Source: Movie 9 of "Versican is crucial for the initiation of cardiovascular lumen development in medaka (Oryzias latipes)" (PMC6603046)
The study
The authors screened ENU-mutagenised medaka (Oryzias latipes) for embryos with cardiovascular defects, isolated a recessive mutant, and studied the role of the extracellular matrix proteoglycan versican in heart and blood vessel development.

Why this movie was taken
It is the wild-type recording for comparison with a mutant filmed separately. The embryo is from a heterozygous cross of Tg(fli1:GFP) medaka, in which endothelial cells express GFP (green). The paper uses the large yolk sac vessels (common cardinal veins, CCV), which connect the heart and embryonic veins, to follow endothelial behaviour. Single panel. Embryos were anaesthetised with tricaine, dechorionated and embedded in low-melting agarose at 36 h post-fertilization, at 28 °C. Each frame is a z-stack projection (10x objective, laser scanning microscope). The methods give one stack every 20 min for 14 h, shown at 4 frames per second, but this file has more distinct frames than that implies, so its timing is uncertain. No clock or scale bar is described.

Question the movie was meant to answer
How do the endothelial cells of the yolk sac vessels move and become arranged over time in a wild-type embryo?

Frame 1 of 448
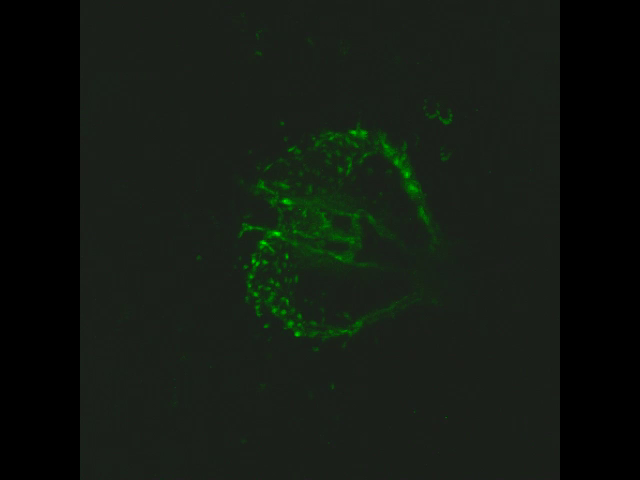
The system is the forming yolk sac circulation of a medaka embryo, with fli1:GFP marking endothelial cells and their precursors. Each common cardinal vein (CCV) will carry blood from the embryonic veins over the yolk surface to the heart. To build it, endothelial cells must spread over the yolk, meet, align and enclose a lumen. They do this in the matrix between the yolk and its covering epithelium, where versican, a bulky hyaluronan-binding proteoglycan, could affect adhesion, spacing and migration. This wild-type recording sets the normal course of that assembly, against which the mutant can be judged.

At this point the CCVs are only partly assembled. On each side of the embryo, endothelial cells form an arc over the yolk. Toward what is probably the trunk, the cells are already joined into a fairly continuous band. Toward the presumed head and heart end, they are still separate, many rounded and some elongated, scattered across a broad zone. The axial vessels between the arcs are further along, already linked into a ladder-like network, probably the head vasculature. Some isolated cells may be fli1-positive but not endothelial, such as myeloid cells. One frame cannot show lumens, flow or direction of migration.

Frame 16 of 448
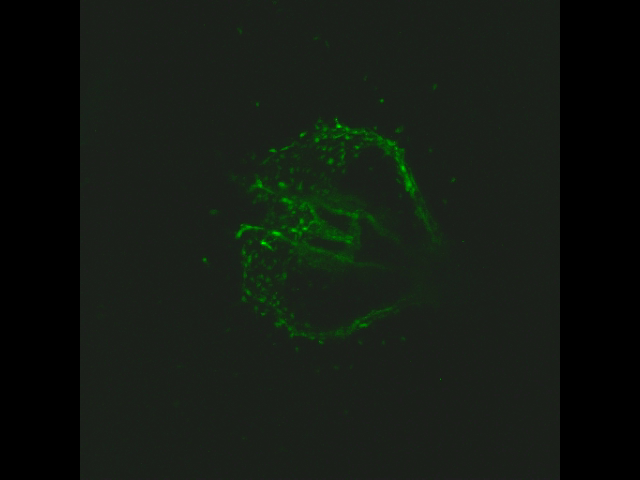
The endothelial cells on the trunk side of both CCVs look more aligned along the vein path. On one side, the lumpy band has become a smoother, narrower set of parallel strands, and a gap where it met the scattered cells is now bridged. Elongated cells strengthen the matching stretch of the opposite vein. This fits cells extending along one another and gaining contacts before or during lumen formation, though yolk-surface contractions during the first z-stack could have exaggerated the lumpiness.

Toward the presumed head and heart, the CCV cells remain a loose, unconnected sheet, so assembly still seems more advanced at the trunk end. Between the axial vessels, fli1:GFP cells now form a branched cluster, probably by migration or rising reporter expression, although a depth shift is possible. Isolated cells beyond the arcs occupy new positions, suggesting motility. The change arrives as one jump after nearly unchanged frames, so individual paths and speeds cannot be followed.

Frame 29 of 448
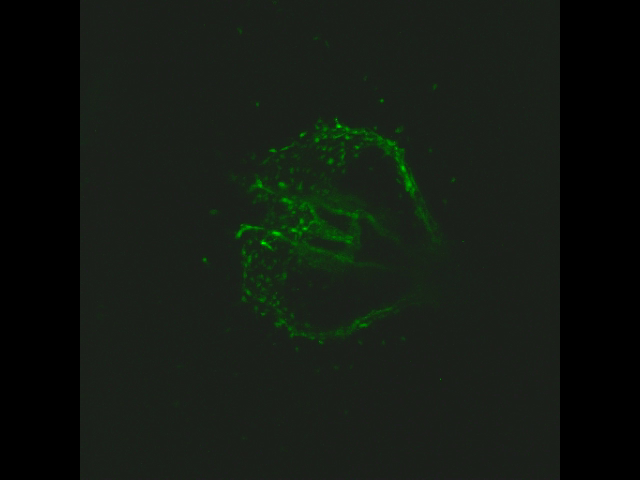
The endothelial cells show no visible change over this interval. The trunk-side strands of both CCVs, the loose sheet of unconnected cells toward the presumed head and heart, and the branched cluster between the axial vessels all keep the same arrangement. Even the isolated fli1:GFP cells beyond the arcs, which changed position in the earlier jump, stay put and keep their shapes.

Because migrating and stationary populations are all unchanged together, this is most likely one z-stack repeated over many video frames rather than a real pause in migration. The stillness therefore says nothing about how stable the cells' contacts are or how fast they move. The trunk-side alignment seen earlier neither advances nor reverses here, and whether the scattered cells go on to join the veins remains open until the next new stack.

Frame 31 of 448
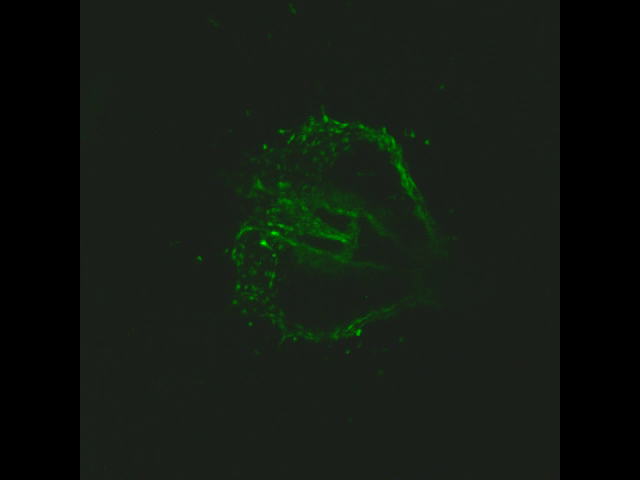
The CCV endothelial cells are starting to sort into vessel margins at the presumed head and heart end. In one vein, cells that had been scattered evenly now form two rough rows, one along the outer edge and one along the inner edge facing the axial vessels, with other cells still between them. The outer row meets a curved strand that now runs on as a longer arch toward the head vessels. This probably reflects cells migrating to the borders of a future broad channel and making contacts there, but no lumen or flow is visible.

The opposite CCV lags: its cells remain a loose sheet, and the elongated chain along its outer edge has broken up, so early alignments can be temporary. Its trunk-side band persists, suggesting more stable contacts. Between the axial vessels, the cell cluster persists as a slightly brighter mesh, with finer, more parallel strands toward the trunk, so cells are probably gathering at the midline; they may include precursors of the heart's endothelial lining. Isolated cells have moved again, supporting the repeated-stack explanation for the earlier stillness.

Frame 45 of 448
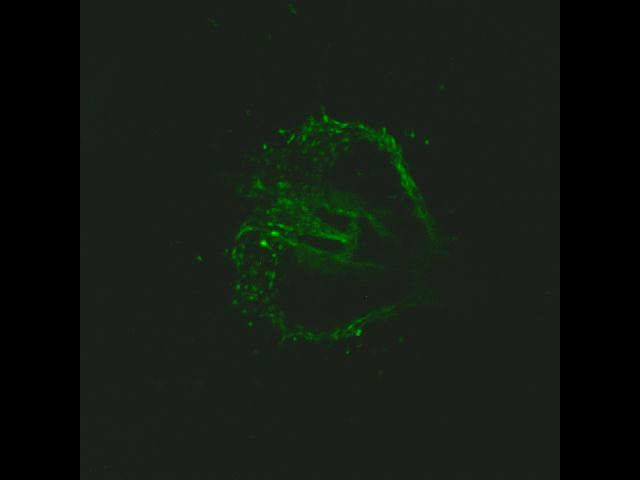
The endothelial cells show no visible change over this interval. The two rough rows of cells bordering one CCV, the loose sheet at the head end of the opposite vein, the trunk-side bands and the head vessels all keep the same arrangement, and even the isolated fli1:GFP cells, which moved between the earlier stacks, hold their positions and shapes. This is again most likely a single z-stack held over many video frames, so the stillness does not show that the two rows have become stable vessel margins. Whether the cells still lying between the rows will join them, and whether the lagging vein will sort in the same way, can only be judged from the next new stack.

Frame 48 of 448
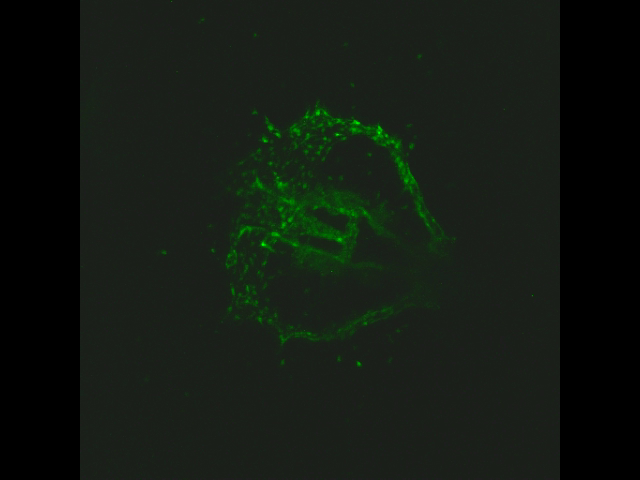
The CCV endothelial cells keep consolidating at the trunk end while those toward the presumed head are still rearranging. Near the trunk, one vein now shows two parallel fli1:GFP edges with a dimmer centre, and the opposite band has become smoother and more continuous. This could be cells lining the walls of an opening channel, but two adjacent strands would look similar and no flow is visible.

At the head end, the inner of the two rows has loosened into scattered, more elongated cells, and a small ring of cells has appeared along the outer edge. The rows I read as emerging vessel margins were therefore at least partly temporary; cells are probably still exchanging contacts. The other vein's sheet remains open, though some cells now join in short chains, and pointed cells project from its outer border, suggesting protrusive activity.

The midline mesh between the axial vessels persists, with separate bright cells toward its head end and more even signal toward the trunk, so this population is being kept rather than dispersing. Isolated cells have moved again, consistent with a new z-stack.

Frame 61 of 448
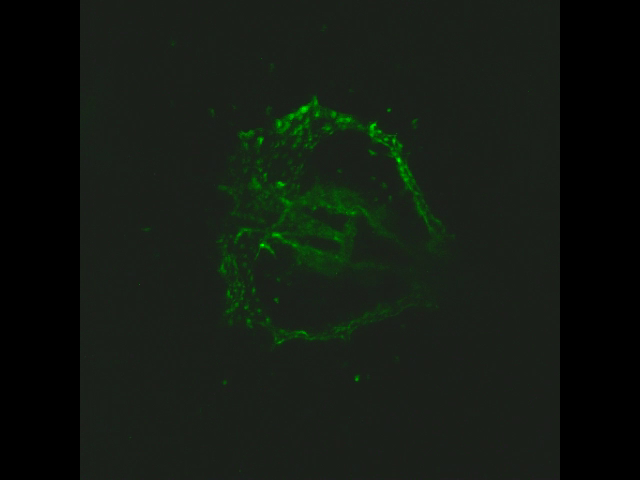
The CCV endothelial cells at the head end are shifting from a loose scatter toward ordered sheets with defined borders. In the previously lagging vein, part of the outer edge is now a nearly continuous fli1:GFP band meeting at a point. The cells behind it appear as roughly parallel streaks, through elongation or because tissue movement during the stack smeared rounded cells. Smooth, inward-curving borders between points suggest a connected sheet under tension, anchored at a few sites, though tension is not measured. The outer edges have also moved outward; migration or yolk-shape change could do this.

In the opposite vein, the small ring is no longer recognisable, and cells form a more compact tract aligned along the vein, consistent with collective rearrangement. The trunk-side bands persist, again suggesting stable contacts.

Near the head, a continuous oblique strand replaces a cell cluster and links the axial vessels, while a short vessel tip now has two distinct prongs, probably a sprout extending. No flow is visible.

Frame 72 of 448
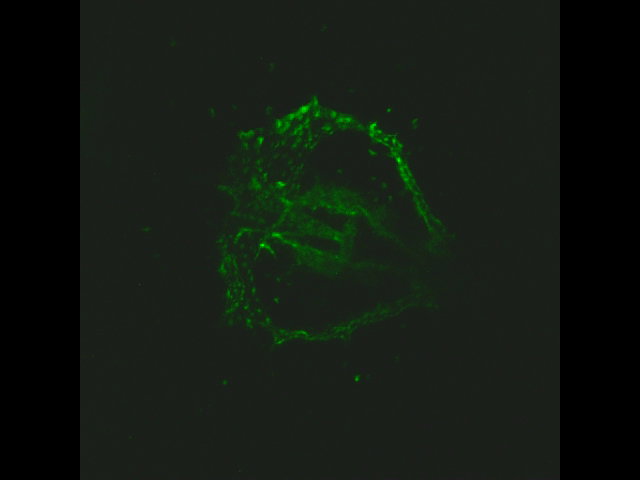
The endothelial cells show no visible change over this interval. The pointed outer border and parallel streaks of the once-lagging CCV, the compact tract of cells in the opposite vein, both trunk-side bands and the oblique strand near the head all keep the same arrangement. The two-pronged vessel tip neither lengthens nor retracts, although a living sprout would be expected to keep remodelling its protrusions, and the isolated fli1:GFP cells beyond the arcs also hold their positions and shapes.

This is again most likely one z-stack held over many video frames, so the stillness cannot show that the pointed sites are firm anchors or that the new outer border is stable. Whether that border persists, and whether the two prongs are a true sprout that goes on to make contact with neighbouring cells, must wait for the next new stack.

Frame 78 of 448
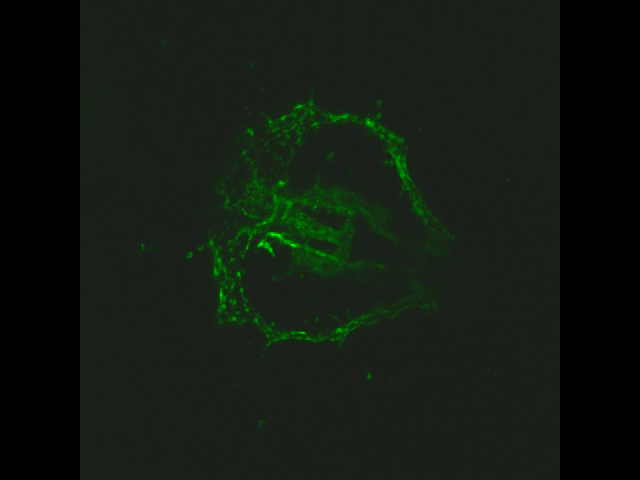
The CCV endothelial cells are defining the vessel edges again, now on both sides. In the vein that had gathered into a compact tract, they form an elongated outer row and a beaded inner row that curves smoothly from near the head vessels to the trunk-side band, with rounded cells between. The return of two rows makes a broad channel with cell-lined borders more plausible, though no lumen or flow is visible. In the opposite vein, the trunk-side band now runs smoothly into the sheet. Cells behind its outer edge are rounded again, so the parallel streaks were brief, and its head-end cells look sparser and dimmer, through spreading, migration or a depth change.

The pointed sites on the outer borders persist, some with thin outward processes, which supports anchorage or protrusive activity there.

Near the head, the oblique strand has a parallel neighbour and continues toward the inner row, probably new connections between head vessels and CCV. The two-pronged tip is blunter and one prong has gone, so my reading of an extending sprout is weakened.

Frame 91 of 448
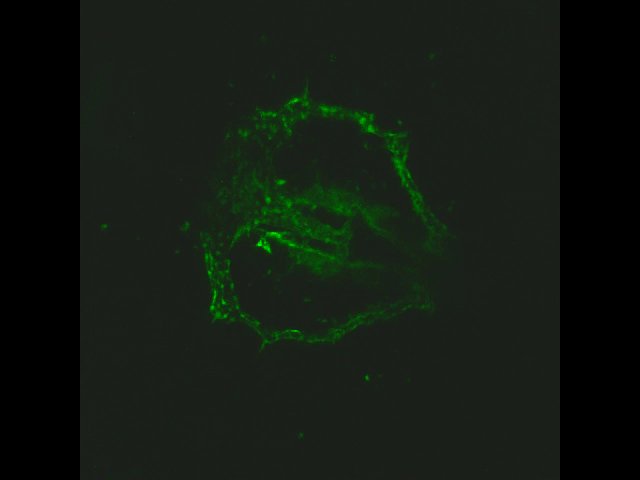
The CCV endothelial cells are linking into a network in the more advanced vein. Rounded cells that lay between its two rows have largely given way to elongated cells and fine cross-bridges, so the head-end stretch now looks like a mesh between two long edges. This suggests cells spreading and making contacts within a shared sheet, perhaps the wall of a broad channel, though no lumen or flow is visible. The inner edge has a gap where it approached the head vessels, so that junction is not yet stable.

In the opposite vein, the outer arc looks jagged, with blurred, doubled clumps. Yolk movement during the stack would produce this, so I do not read it as cells regrouping. Cells nearer the head form faint streaks pointing toward the head vessels, probably by spreading and alignment, although the same movement or a depth change could contribute.

The trunk-side corner of that vein now bears a longer outward process, but a pointed site on the other vein has smoothed away, so not all are lasting anchors. The paired oblique strands near the head are no longer distinct, weakening my reading of new connections.

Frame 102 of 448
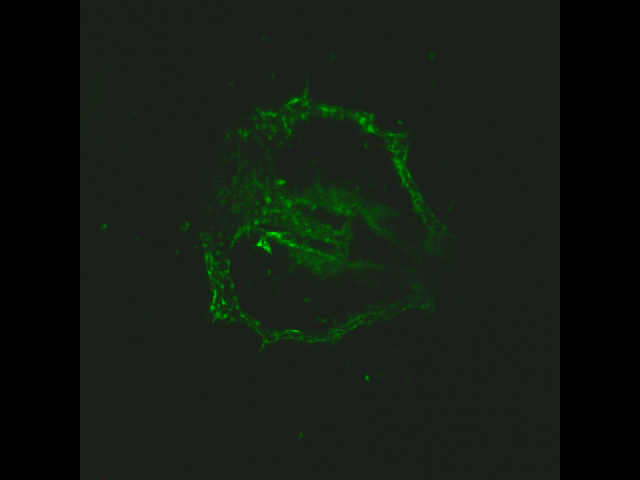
The endothelial cells show no visible change over this interval. The mesh of elongated cells and cross-bridges in the more advanced CCV, the gap between its inner edge and the head vessels, the clumps and faint streaks in the opposite vein, and both trunk-side bands all keep the same arrangement. Even the thin outward process on the opposite vein's outer border neither extends nor retracts, and the isolated fli1:GFP cells beyond the arcs stay where they were.

Since fine protrusions and motile cells are as still as the joined bands, this is again most likely one z-stack held over many video frames. The stillness therefore does not show that the cross-bridges are lasting contacts. Whether the mesh closes into a continuous sheet, and whether its inner edge reconnects with the head vessels, must wait for the next new stack.

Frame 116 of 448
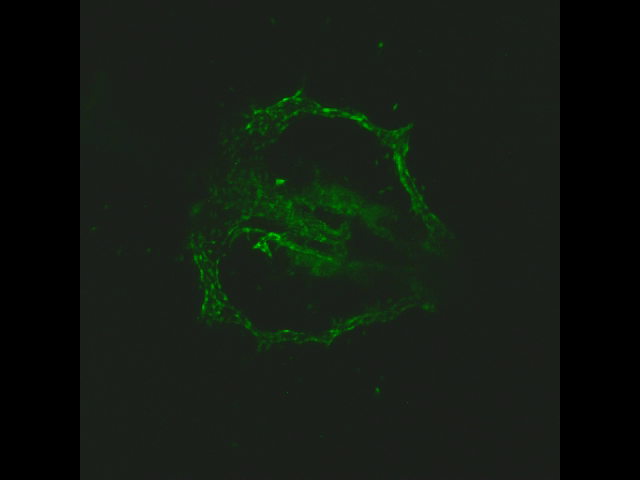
The CCV endothelial cells in the once-lagging vein now form a smooth, well aligned tract. Elongated cells lie end to end along the outer arc, and with the arc sharp again, the jagged clumps were most likely yolk movement. At its head end the tract fans into a tapering mesh with an outer and an inner edge, much like the opposite vein, as expected if cells are joining into one sheet with defined margins. The bridge to the trunk-side band is now an even, continuous strand.

The opposite vein keeps its mesh, supporting lasting contacts. Its outer border gains a new point while an older one becomes blunter, and the long process on the other vein has shortened, so these sites keep remodelling.

Near the head, an arched strand now runs continuously from an axial vessel toward that vein's inner edge, but a gap remains. The branched tip beside it encloses small openings, probably a looping vessel. No flow is visible.

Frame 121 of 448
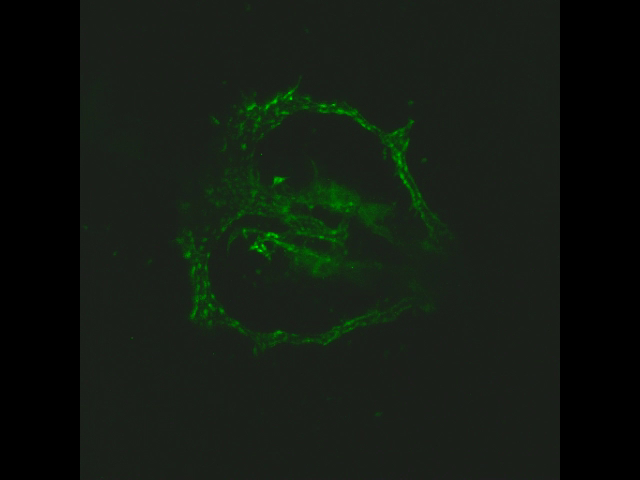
The CCV endothelial cells are extending the channel toward the head on both sides. In the once-lagging vein, more fli1:GFP cells fill the head-end fan, and their inner border now curves smoothly back toward the head, as expected if cells join or spread within a shared sheet; a depth change could reveal cells too. Its trunk-side band shows two parallel edges around a darker centre, consistent with an opening channel, though no flow is visible. The head-end mesh of the other vein has moved outward as a unit, either by collective migration or by yolk-shape change. One pointed site now bears a longer process, so protrusive activity continues.

Near the head, the arched strand still joins the axial vessel and outlines the front of a dark disc that holds the compact forked cluster. A fainter crescent and a bright cell cluster lie on the other side of the head. I probably misread the arch as a link to the CCV; vessels around paired eyes fit better, and the forked tip is then early eye vasculature rather than a head-vessel sprout.

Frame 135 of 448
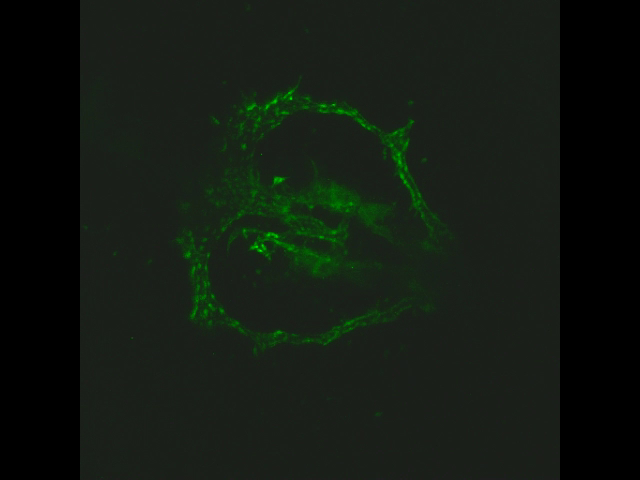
The endothelial cells show no visible change over this interval. The head-end fan of the once-lagging CCV, the mesh of the opposite vein, the paired edges of the trunk-side band and the compact cluster beside the head vessels all keep the same arrangement. The thin process on the outer border neither extends nor retracts, and the isolated fli1:GFP cells near the veins stay where they were.

Fine protrusions and motile cells are again as still as the joined bands, so this is most likely one z-stack held over many video frames. The stillness therefore does not show that the two parallel edges are the settled walls of a channel. Whether the darker centre between them widens, as an opening lumen should, and whether the head-end cells keep joining toward the heart, must wait for the next new stack.

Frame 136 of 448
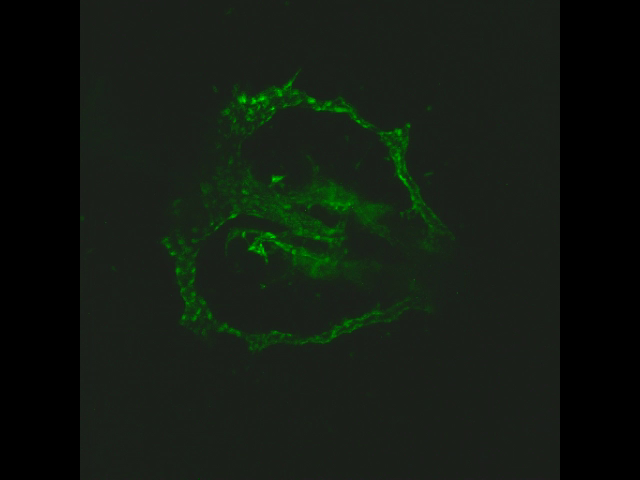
The CCV endothelial cells resume rearranging, and the head-end stretch of the more advanced vein is becoming a clearer channel-like structure. Its cells now lie mainly in two edge rows joined by a few cross-bridges, and the whole stretch has moved outward again, by collective migration or a change in yolk shape. A thin line of elongated cells from the midline mesh between the eyes now reaches almost to its inner edge, so the gap noted earlier is closing, probably as cells extend along one another. If that mesh includes heart precursors, this is the vein's future route to the heart.

In the once-lagging vein, head-end cells have gathered into a denser, brighter group behind a smooth inner border, while those nearer the head remain sparse and dim. The paired trunk-side edges persist without clear widening, so lumen opening is still unproven, and no flow is visible.

The compact cluster at the eye has drawn out a pointed process, suggesting renewed protrusion. Isolated cells have also moved, supporting a new z-stack.

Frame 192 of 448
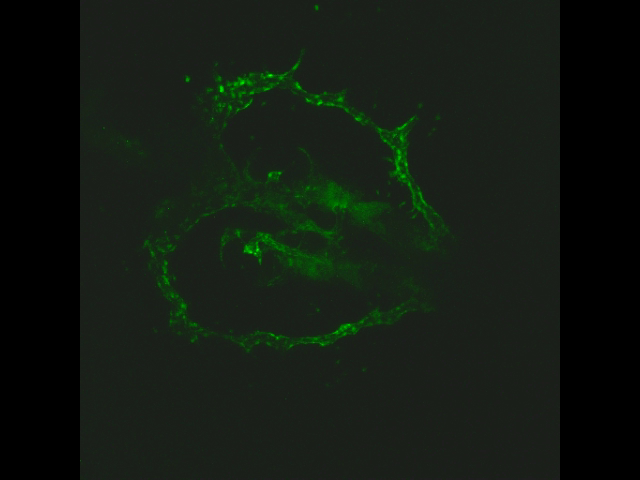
The CCV endothelial cells are linking both veins to the midline and drawing the loose sheets into narrower, better-bordered tracts. In the more advanced vein, the inner row becomes a nearly continuous border as the head-end stretch moves outward; fewer rounded cells lie inside. A clump midway to the trunk has become two edges around a dimmer centre, which fits an opening channel, though no flow is visible. In the once-lagging vein, the cells bunch into elongated streaks, while a thin row marks the inner border toward the head. Both inner borders now converge on one dim cell sheet in front of the eyes.

Behind that sheet, the dense mesh between the head vessels narrows and dims into an oblique, tube-like tract. This is probably endocardial cells gathering into a heart tube, with the sheet as its venous inflow.

Two pointed sites on the once-lagging vein's outer border lengthen steadily, and short side processes appear along its trunk-side band, suggesting sustained protrusion. Crescents flank a compact cluster on both sides of the head, supporting early eye vasculature; in zebrafish, the first hyaloid vessel enters through the optic fissure and its network reaches the lens (PMC4406013).

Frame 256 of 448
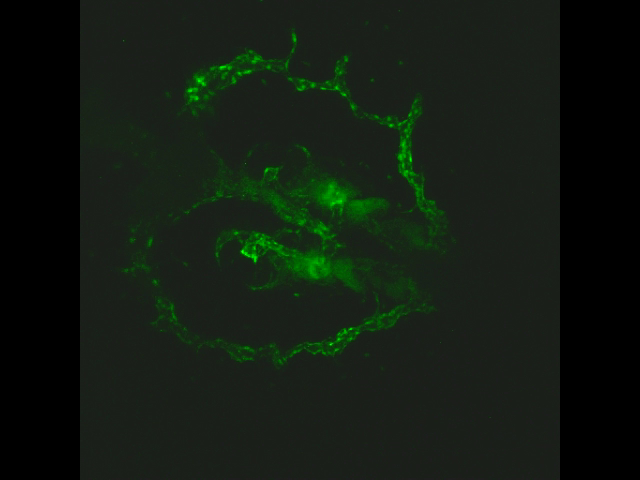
The endothelial cells of both CCVs are opening their head ends into a shared, funnel-like sheet at the probable heart inflow, while their outer edges branch. A broad fli1:GFP tract strengthens between the eyes, probably the endocardium of the heart tube, and its flared front end receives a thin inner border from each vein. These borders dim but remain traceable. The bright head-end cells shift away from the head in one vein and become sparse in the other, leaving a faint, even sheet that may be stretched venous wall or wall curving out of focus over the yolk. Lumens and flow remain unproven.

In the once-lagging vein, three pointed outer sites grow into longer projections; the two nearer the trunk now contain several cells, so they look like true branches. The stretches between them thin into narrow concave strands, probably as cells move into the branches or are drawn taut. Short side processes largely disappear from the trunk-side band. In the opposite vein, that band opens into a mesh and sends a slender spur toward the embryo, lengthening stack by stack.

The eye clusters become small loops, supporting early eye vasculature. The paired diffuse patches brighten, possibly non-endothelial arch mesenchyme.

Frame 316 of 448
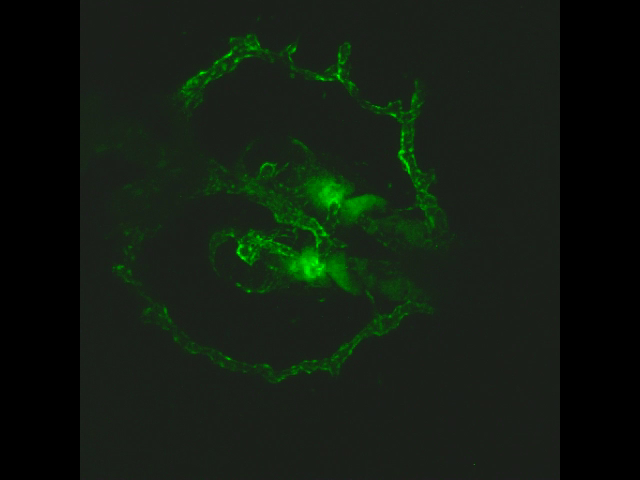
The endothelial cells are turning CCV sheets into narrower, tube-like vessels. In the once-lagging vein, the head-end clump first spreads into aligned rows, then becomes a slimmer tract; the trunk-side stretch develops two sharp edges around a dimmer centre, the strongest sign yet of an opening lumen. Its outer branches diverge: the one nearest the head shortens to a stub, while the middle one becomes a narrow loop, so only some projections are kept and remodelled. The opposite vein also loses much of its mesh and gains smoother paired borders. Its beaded row toward the midline tract fades, but a dim, smooth-edged sheet still spans the space from both veins to the tract's flared end, so the inflow route probably persists.

The midline tract gains smooth walls and a sharp bend at its narrow end, supporting endocardium of a heart tube that is probably bending, with the flared end as inflow. Fine strands run from beside the narrow end toward the paired bright patches, as expected for an outflow meeting the first arch arteries. The eye loops round into rings, probably vessels around the lenses. No blood flow is visible.

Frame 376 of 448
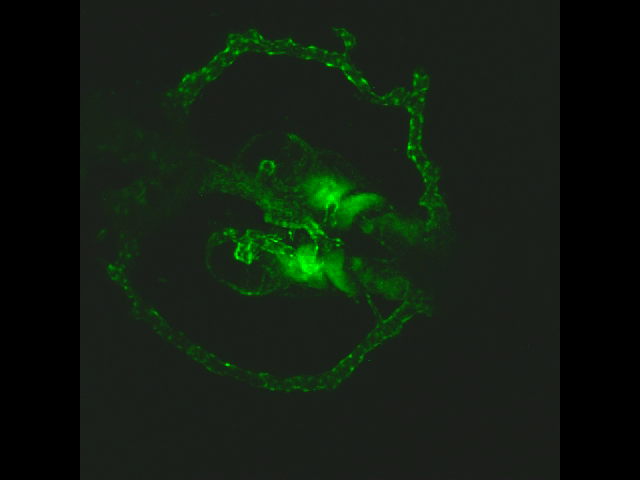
The endothelial cells of both CCVs are completing the change from uneven sheets to smooth, fairly uniform vessels. In the once-lagging vein, the narrow strands between branches widen into a tube with bright cell bodies along both edges. The stub nearest the head and a brief small loop near the trunk-side branch merge into the wall, and the two remaining branches shorten, so some outer projections are temporary. The opposite vein loses its outer points and becomes an even, two-edged arc. This probably reflects cells flattening around an opening lumen, perhaps helped by early fluid pressure, though no flow is visible.

The slender spur on the opposite vein's trunk-side end now forms a clear Y with it and reaches the embryo's edge. Because it lengthened from the vein, it is probably a sprout that may become a tributary, while a similar strand on the other side fades.

The midline tract's wall becomes regularly stepped, as expected if a beating heart moves during line scanning. This supports the endocardium reading and suggests that contraction has begun. Both veins' sheets toward its inflow remain faint.

